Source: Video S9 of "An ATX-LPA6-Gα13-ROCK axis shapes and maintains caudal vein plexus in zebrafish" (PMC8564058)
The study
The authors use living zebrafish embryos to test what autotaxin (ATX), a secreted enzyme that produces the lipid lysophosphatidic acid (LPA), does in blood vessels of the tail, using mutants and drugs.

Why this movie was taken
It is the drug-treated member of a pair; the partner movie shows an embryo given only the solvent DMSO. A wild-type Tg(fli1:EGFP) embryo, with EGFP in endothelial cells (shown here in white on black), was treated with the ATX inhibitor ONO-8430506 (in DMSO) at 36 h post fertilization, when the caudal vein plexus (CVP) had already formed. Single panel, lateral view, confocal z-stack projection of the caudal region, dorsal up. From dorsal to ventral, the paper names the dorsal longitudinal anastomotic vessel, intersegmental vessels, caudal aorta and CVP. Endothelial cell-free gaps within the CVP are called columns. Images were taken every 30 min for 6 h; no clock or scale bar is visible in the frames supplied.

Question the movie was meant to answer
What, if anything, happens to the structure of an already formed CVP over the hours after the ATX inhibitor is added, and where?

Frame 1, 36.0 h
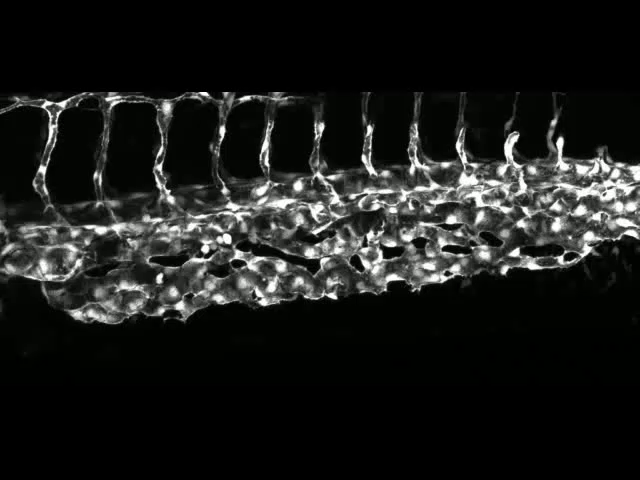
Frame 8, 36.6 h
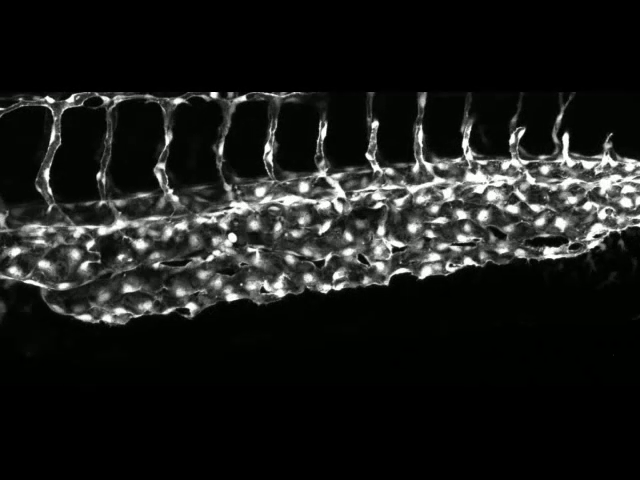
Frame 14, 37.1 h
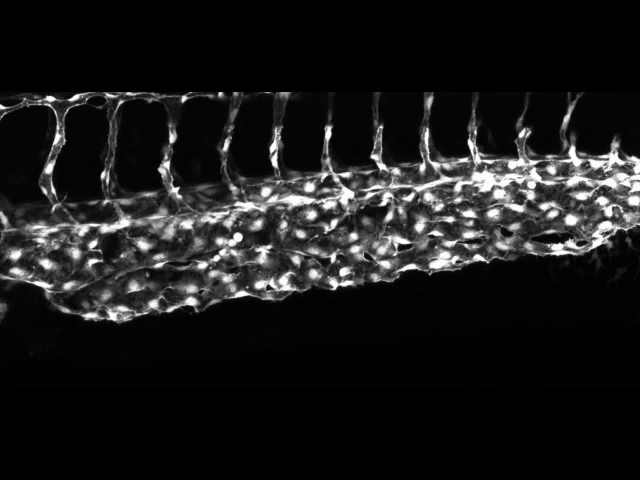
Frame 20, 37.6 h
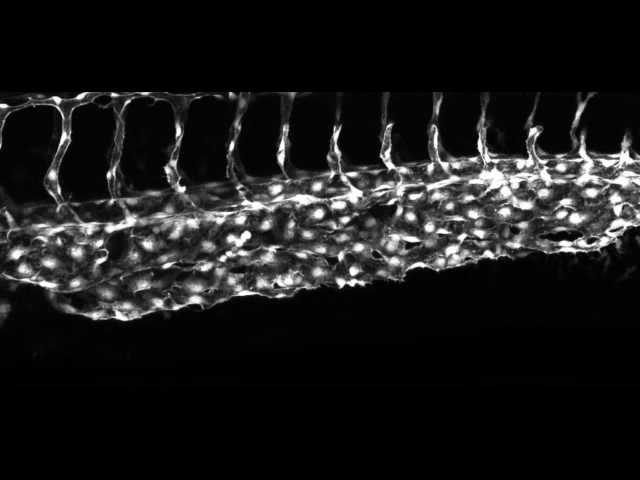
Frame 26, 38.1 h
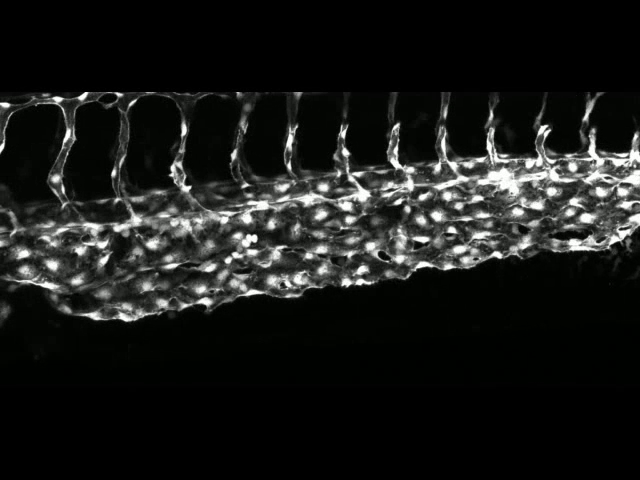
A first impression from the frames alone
Most columns close within one sampling step, then the total hardly changes. Seen: the long central column and many smaller ones are open in frame 1, and most are slits or gone by frame 2. The frames fall into one single frame followed by runs of six identical ones. Frame 2 is therefore probably the next scan, nominally 30 min later, and the closure curve has only one unresolved step. Known: ATX makes extracellular LPA, and LPA can drive ROCK-dependent stress fibres in cultured endothelium. Inference: if the drug is the cause, the LPA pool and the tension it supports must turn over within minutes, so column shape would be held actively rather than fixed by matrix. A sudden change in blood pressure, drug-induced vessel relaxation, or handling could be equally fast.

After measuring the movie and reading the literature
Drug closes tail-vein gaps within thirty minutes
In one zebrafish embryo given an inhibitor of a lipid-making enzyme, 9 of 13 gaps in the tail-vein network shrank to half or less within about half an hour, against 0 of 15 in one solvent-treated partner, a rapid effect the source paper already reports and plots.

The caudal vein plexus is a mesh of venous channels around endothelial-free gaps, the columns. The first reader saw most columns of one inhibitor-treated embryo close in one step, after which the total barely changed. The pixels bear this out. The file holds 13 scans, matching 30-min sampling over 6 h. Total column area falls to 0.39 at the second scan and then stays between 0.29 and 0.39; the depth of the step depends on threshold (0.26-0.59 raw). Column by column, after matching image blur, 9 of 13 have halved by that scan, against 0 of 15 in the DMSO partner; among small columns it is 6 of 9 against 0 of 9.

Some measurements go against the simple reading. Four of 13 columns did not halve at once, and 11 of 13 had by the next scan. The flat total hides continuing closures, offset by a gap that opens late. Elongated columns are not special: 5 of 7 halve, as do 4 of 6 rounder ones. By 6 h, 4 of 15 DMSO columns have also halved.

In a cross-section movie, possibly of the same embryo, the dorsal lumen is wider by the second scan, while plexus height hardly changes. The gaps thus seem to close because neighbouring channels widen into them. Why they widen is not seen here. Loss of LPA6- and ROCK-dependent contractile tone is the best account, and rests on the paper's experiments: actin puncta 30 min after inhibitor, and agonist constriction within minutes that is weaker in receptor mutants and under a ROCK inhibitor.

Handling is unlikely given the DMSO embryos. Flow does not collapse: plexus motion before and 20 min after drug is similar, but heart and aorta motion are about 15-18% lower and the beat perhaps 9% slower. That is one embryo with unknown frame rate and no pressure reading, so a contribution from flow stays open. LPA turnover, endothelial tension and the role of matrix were not tested in anything I read.

The finding is in the source paper. It describes rapid shrinkage, plots column area for three inhibitor and four DMSO embryos, shows 10-min cross sections with onset at 10 min, and proposes contractile force as the maintaining mechanism. Its means, read by eye, are about 0.70 at 30 min, 0.45 at 60 min and 0.2 at 6 h, so one step then a plateau describes this embryo, not the group. What remains new is an untested inference about LPA turnover and matrix.

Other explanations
1. Handling or medium change: about 5%. 0 of 15 DMSO columns halve at scan 1; Fig 5E DMSO (n=4) stays near 1.
2. Change in flow or pressure: about 12%. S11 (before) v S12 (20 min after), boxes placed on each motion map: motion SD is 2.97 > 2.81 in anterior CVP, 1.64 > 1.81 in posterior CVP, 3.30 > 2.72 in trunk aorta and 2.75 > 2.35 at the heart. Heart peak is 0.087 > 0.079 cycles/frame, about 9% slower if the frame rate is equal (unknown). So no collapse or surge, but a modest fall at heart and aorta goes against 'flow unchanged'. One apparently identical embryo; pressure not measured; SD is a crude index. Fig 7 shows flow resumption does not subdivide the CVP with the inhibitor present (n=3), arguing for an effect beyond flow, but this is formation, not maintenance.
3. Focus, dimming or projection: about 3% as the whole cause. Part of the lost area may be widened vessels overlapping in projection; slits remain.
4. Off-target dilation by the drug: about 5%. atxb and lpar6 mutants share the fused CVP, but that is chronic loss.

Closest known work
PMC8564058 (source; opened): same drug, stage, readout, speed, control and contractility model. Left as new: only the LPA-turnover and no-matrix-memory inference, untested.
PMC10706262 (opened, passages): nearest other paper; CVP pillars and meshes at 10-min steps, a third of pillars lost between 28/32 and 48 hpf, meshes shrinking over time in silent-heart embryos. Same structures, slower, no ATX; it keeps flow alive as a rival.
PMC6026200 (opened, passages): flow drives CVP pillar formation; BDM blocks it. Hours, no ATX.
PMC4646642 (opened, passages): ATX inhibitor and plasma LPA in mice; no usable turnover time in the passages read.
PMC4657331 (abstract only): LPP3 degrades LPA and limits LPA6 signalling.

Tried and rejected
First segmentation included spaces between intersegmental vessels and was discarded. 'mean3-12' in a check and late values of posterior columns in a check touch the blank registered edge and are not used. First flow boxes were partly off target in S12 and were replaced. My first report said 8 of 13 columns at <=0.36; the recount of a check is 9 of 13. Blur, dimming and drift were tested as the source and rejected. Elongated-only closure rejected (5 of 7 v 4 of 6). Literature search for LPA turnover gave nothing usable.

